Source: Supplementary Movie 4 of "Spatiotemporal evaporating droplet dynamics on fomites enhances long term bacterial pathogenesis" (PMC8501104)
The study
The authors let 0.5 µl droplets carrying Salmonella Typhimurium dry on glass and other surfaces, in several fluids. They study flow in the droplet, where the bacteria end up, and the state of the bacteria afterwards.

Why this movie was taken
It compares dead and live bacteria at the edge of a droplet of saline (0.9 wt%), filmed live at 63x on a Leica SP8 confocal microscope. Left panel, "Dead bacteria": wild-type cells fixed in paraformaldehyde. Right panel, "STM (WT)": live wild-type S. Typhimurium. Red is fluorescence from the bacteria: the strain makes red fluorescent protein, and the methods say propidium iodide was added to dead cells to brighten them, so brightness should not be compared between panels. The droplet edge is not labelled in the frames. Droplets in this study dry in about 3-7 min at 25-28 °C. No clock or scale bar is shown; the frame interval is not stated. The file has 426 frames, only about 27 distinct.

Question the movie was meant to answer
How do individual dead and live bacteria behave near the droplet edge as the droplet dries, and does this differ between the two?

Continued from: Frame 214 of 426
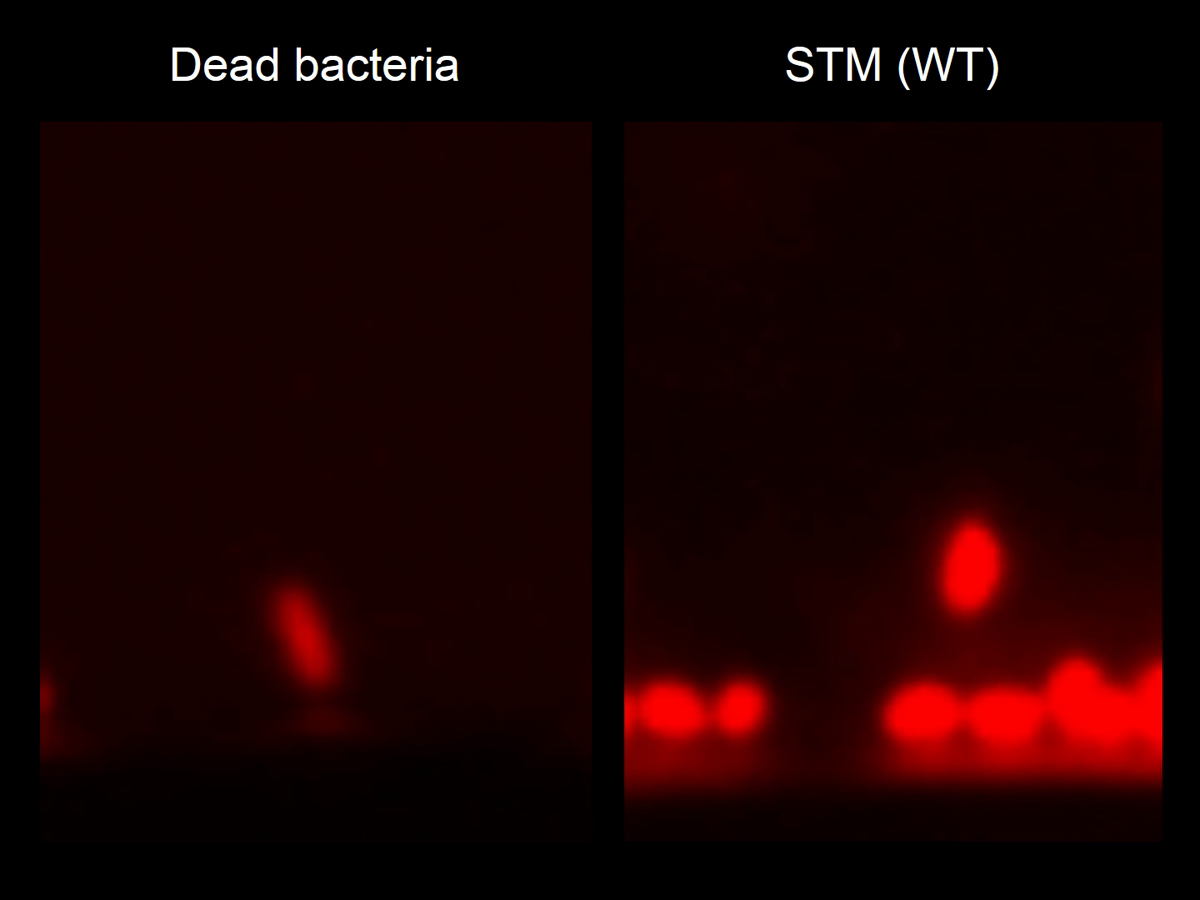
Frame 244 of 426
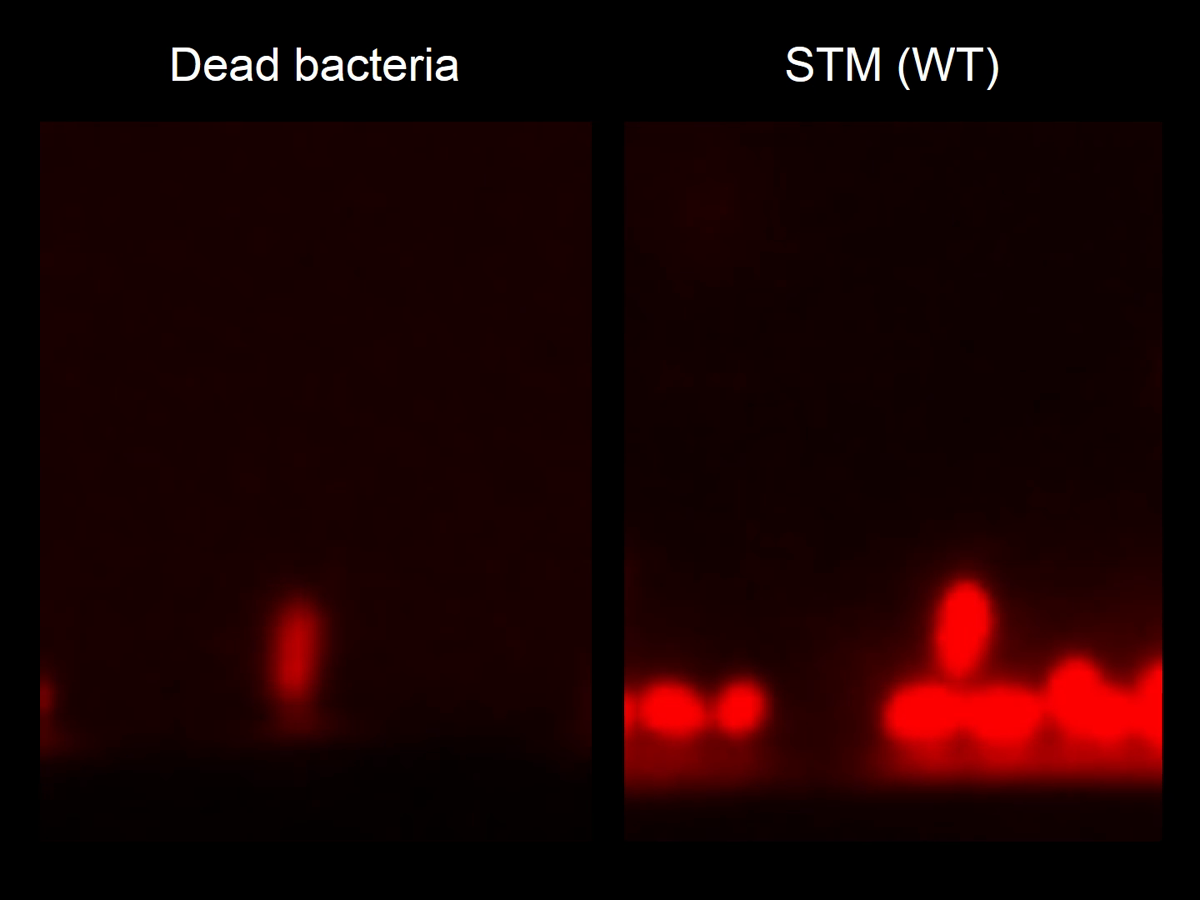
The live cell reaches the row at the rim and becomes a candidate for a second layer. After another step of about 0.6 body length, its leading pole meets, or almost meets, the junction between two lodged cells. It is still nearly perpendicular to the rim, whereas those two lie along it. Flow carrying it into the groove between them is sufficient explanation, since it neither veers toward the open gap nor visibly displaces the row. Whether it attaches, pivots flat or backs away will say more about live behaviour than its approach did.

The fixed cell advances only about 0.15 body length but swings some 20-25° through perpendicular, its rimward end sweeping furthest. That pole is therefore not anchored, even this close to the edge, and so large a turn without motility probably reflects Brownian rotation or local shear. A faint spot deep in the live film may be another out-of-focus cell moving rimward.

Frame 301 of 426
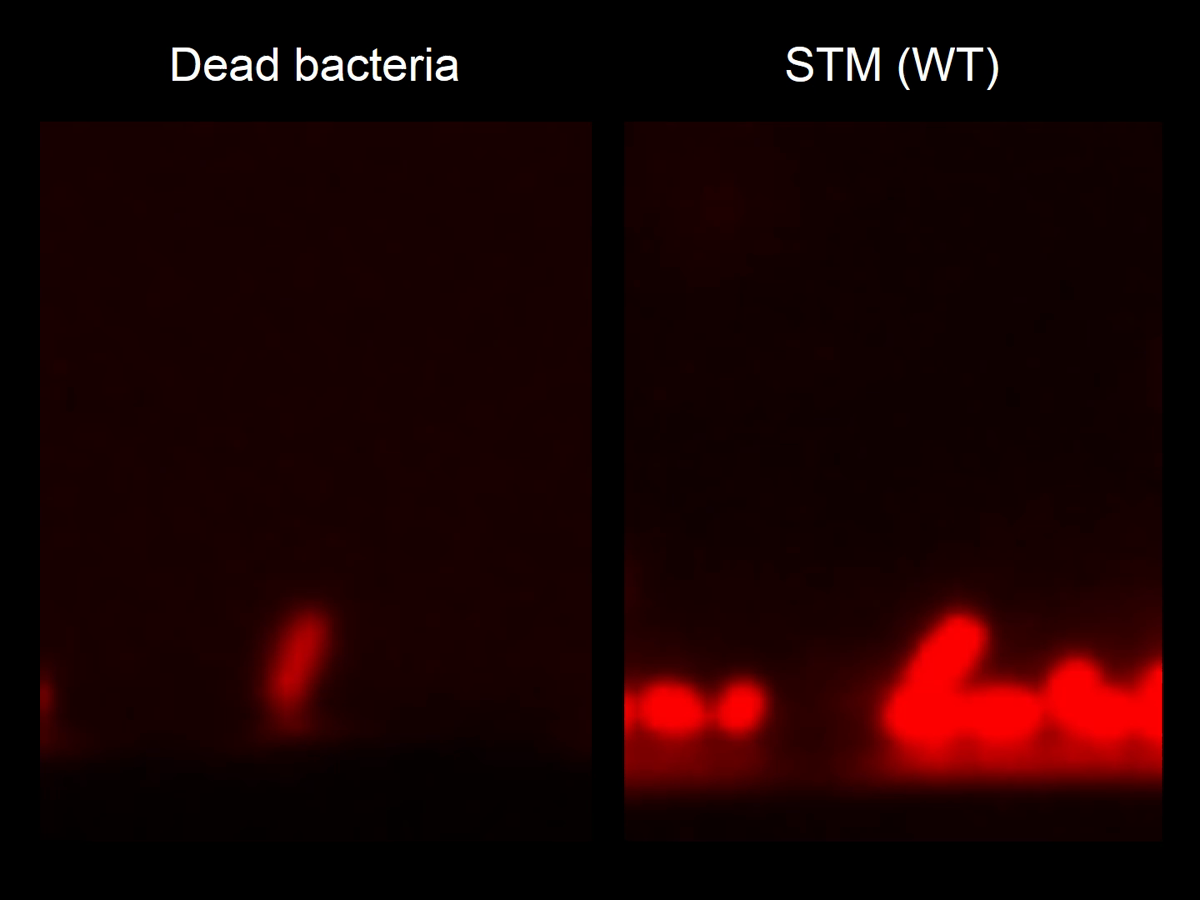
The live cell has met an obstacle and is tipping over against it. Its leading pole leaves the junction and shifts onto the lodged cell beside the gap, while its trailing pole moves rimward, leaving the body leaning about 35° from perpendicular. Flow pushing on a rod whose front is blocked would produce such a turn, although flagellar thrust or Brownian rotation could add to it. Its longer outline suggests it is lying more within the focal plane. It has not backed away, so second-layer stacking gains support, but adhesion is unproven and the merged outlines could hide overlap in depth. The lodged cells do not yield.

The fixed cell advances only about a tenth of a body length and turns some 15° the same way, both ends swinging about its middle. Turning without visible neighbour contact shows that neither life nor collision is required. The faint spot deep in the live film has not moved rimward, which weakens my suggestion of an incoming cell.

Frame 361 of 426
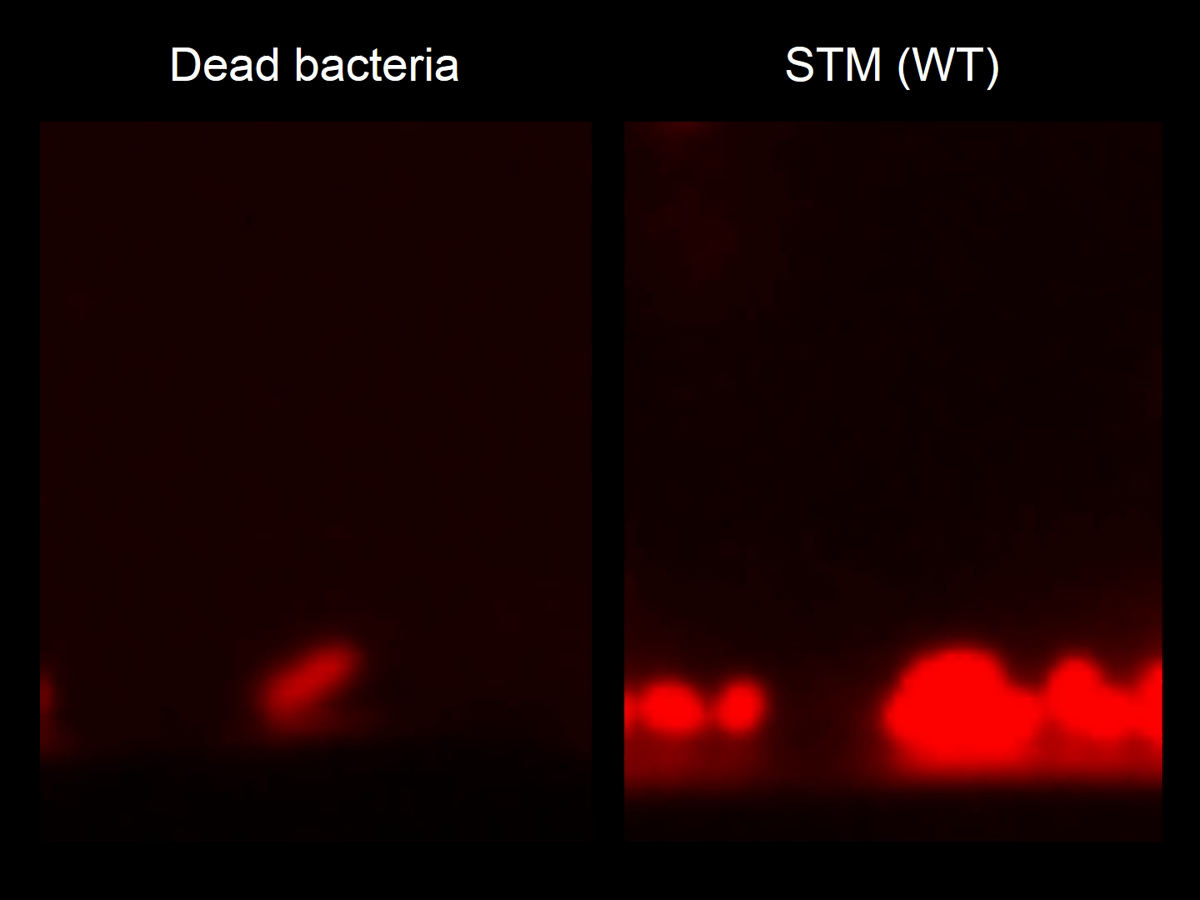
The live cell settles into a second layer. In one step its trailing pole falls rimward onto the two lodged cells; in the next the body only levels slightly, merging with them into one mound. A fall followed by near-rest fits outward flow pressing a blocked rod flat until neighbours, glass and thinning film hold it. The rest is seen across only one step, however, so firm lodging and adhesion remain guesses, and the saturated mound hides whether the cell lies beside or partly over the others. The row and its gap hold.

The fixed cell does much the same without neighbours. It turns in two steps by about 35°, its inner pole swinging about half a body length while its rimward pole shifts roughly a tenth, leaving it closer to parallel with the edge. It has now kept turning in one direction for several steps, which fits a sustained torque better than Brownian rotation. In other drying drops, radial flow acting on one end of an ellipsoid is reported to turn it parallel to the contact line [PMC4967893]. The liquid wedge or glass is probably stopping this rod's leading pole, which was freer earlier, so tipping at the rim needs neither flagella nor life.

The faint spot now drifts slightly rimward and a second appears behind it, reviving the idea of incoming, out-of-focus live cells.

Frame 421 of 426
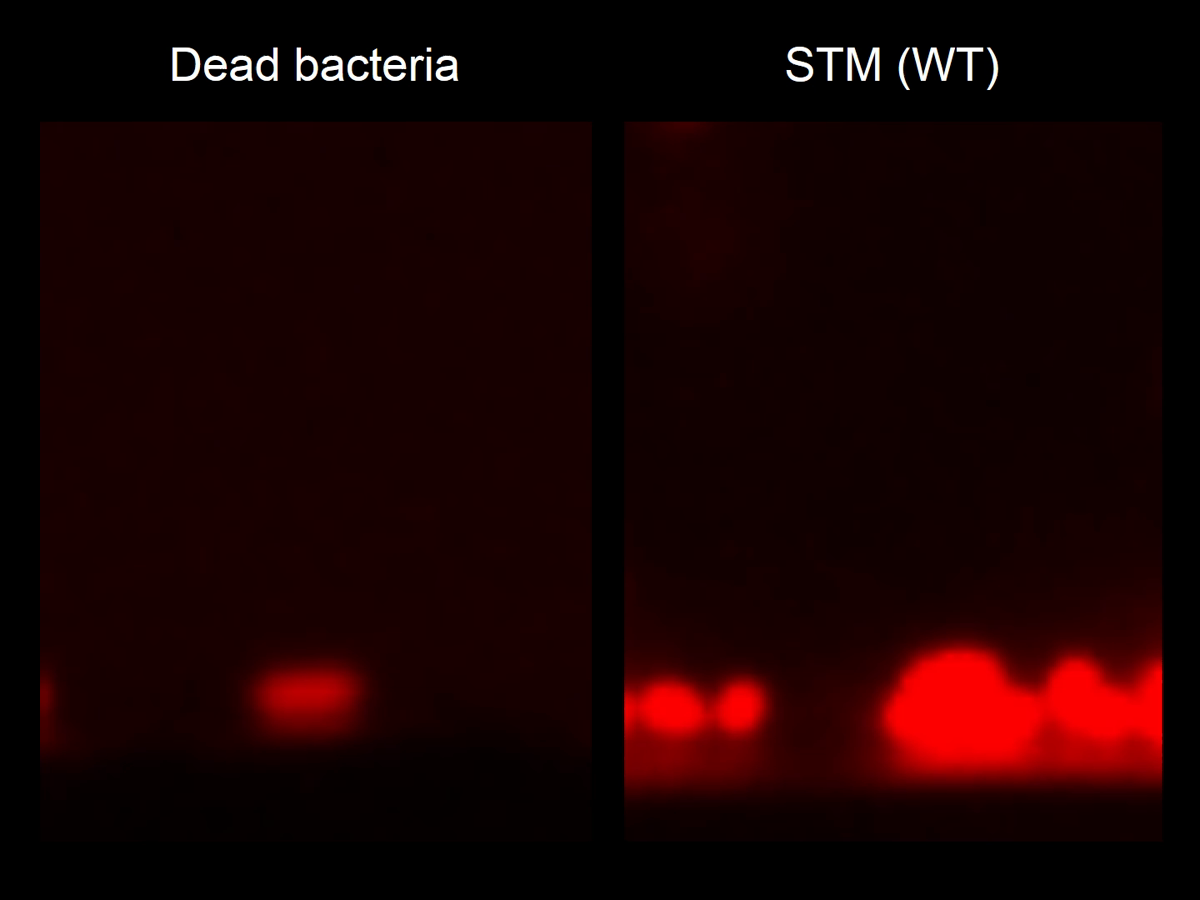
The fixed cell finishes lying down along the presumed rim, ending much as the live rods do. In one step its inner pole falls rimward, taking the body from about 35° to about 8° off parallel, the largest turn of its tipping; in the next it changes by only about 3°, with about a tenth of a body length of net advance altogether. A growing turn followed by near-arrest fits flow pushing the free end of a rod whose leading end the wedge has stopped. It comes to rest about as far inside the rim as the dead cell lodged at the side, so a fixed body alone can be held there. Lying parallel probably lets the whole rod share one liquid depth, where film or glass can hold it, though adhesion is unproven. The dim glow on its rimward side is probably its reflection, not a second cell.

The live panel is unchanged even in its faint spots while the dead panel still advances, so that recording has probably ended and is being held. Its stillness now says nothing about lodging; only the slight levelling described last time does.

With one free cell followed in each panel, alignment along the rim needs no living activity; the visible difference is stacking, where live neighbours already occupied the rim.

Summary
Evaporation from a drying droplet probably drives liquid outward, carrying bacteria to the rim, where the thinning wedge stops them. Times are frame numbers, since no clock is shown, and each panel offers only a new picture about every 30 frames, so paths between pictures are inferred. At frame 1, live *Salmonella* already line the presumed rim in a row with one gap, and part of a dead cell is lodged at the dead rim; none of these moves. One fixed cell and one live cell travel outward. The fixed cell appears nearly two body lengths closer by frame 32, if it is the same rod, then creeps by about 0.2-0.5 body length per picture. The live cell makes steadier steps of about 0.4-0.7, without an obvious tumble, and its axis sometimes departs from its path (frames 123-183). It reaches the junction of two lodged cells by frame 244, leans over by about 274 and lies in a second layer by about 305; its last new picture comes at about 335. The fixed cell turns in one direction from about frame 214, swings through perpendicular by 244 and tips down near the bare rim until about 395, ending almost parallel to it. Outward flow can explain both journeys, though weak swimming cannot be excluded.

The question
The movie answers this partly. Both cells move rimward, rotate and finally lie along the rim (dead: frames 1, 244, 421; live: frames 1, 244, 335), so neither transport nor alignment requires life. Supplementary Movie 1 agrees: live cells without the flagellin gene also stream to the edge. In other drying drops, radial flow acting on one end of an ellipsoid is reported to turn it parallel to the contact line [PMC4967893]. The live cell shows no distinct swimming, reversal or escape. The visible differences are its steadier approach and its stacking on neighbours, but the dead rim was empty where its cell arrived, so stacking cannot be credited to being alive. One free cell per panel, possibly different time bases and drying stages, and a live panel held still after frame 335 prevent a firm comparison.

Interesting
First, the live cell stacks on occupied rim while a nearby gap stays open (frames 244-335). Capture may depend simply on where the flow line ends, and inner-layer cells might stay wet longer. I am confident of the stacking but not of any benefit. Many tracked arrivals at rims pre-seeded with live or dead cells, plus viability staining by layer, would test this.

Second, the fixed rod's rimward pole nearly stops by about frame 274, while its inner pole keeps swinging down until about 365, always in the same direction. The wedge or glass may act as a pivot on which outward flow exerts a torque; a liquid surface pressing on the rod could do so too. I am fairly sure of the sequence, less of its cause. Film-thickness interferometry with rod-shaped beads and non-stick glass could separate these.

Third, lodged live cells look shorter and rounder than the fixed rod (frames 1, 421), and the free live cell's outline shrinks by nearly a fifth in area between frames 32 and 214. This could mean osmotic water loss, tilted bodies, dimming or a change of focus; saturation and fixation make it uncertain. Unsaturated three-dimensional imaging with a membrane dye, comparing saline with water, would test it.

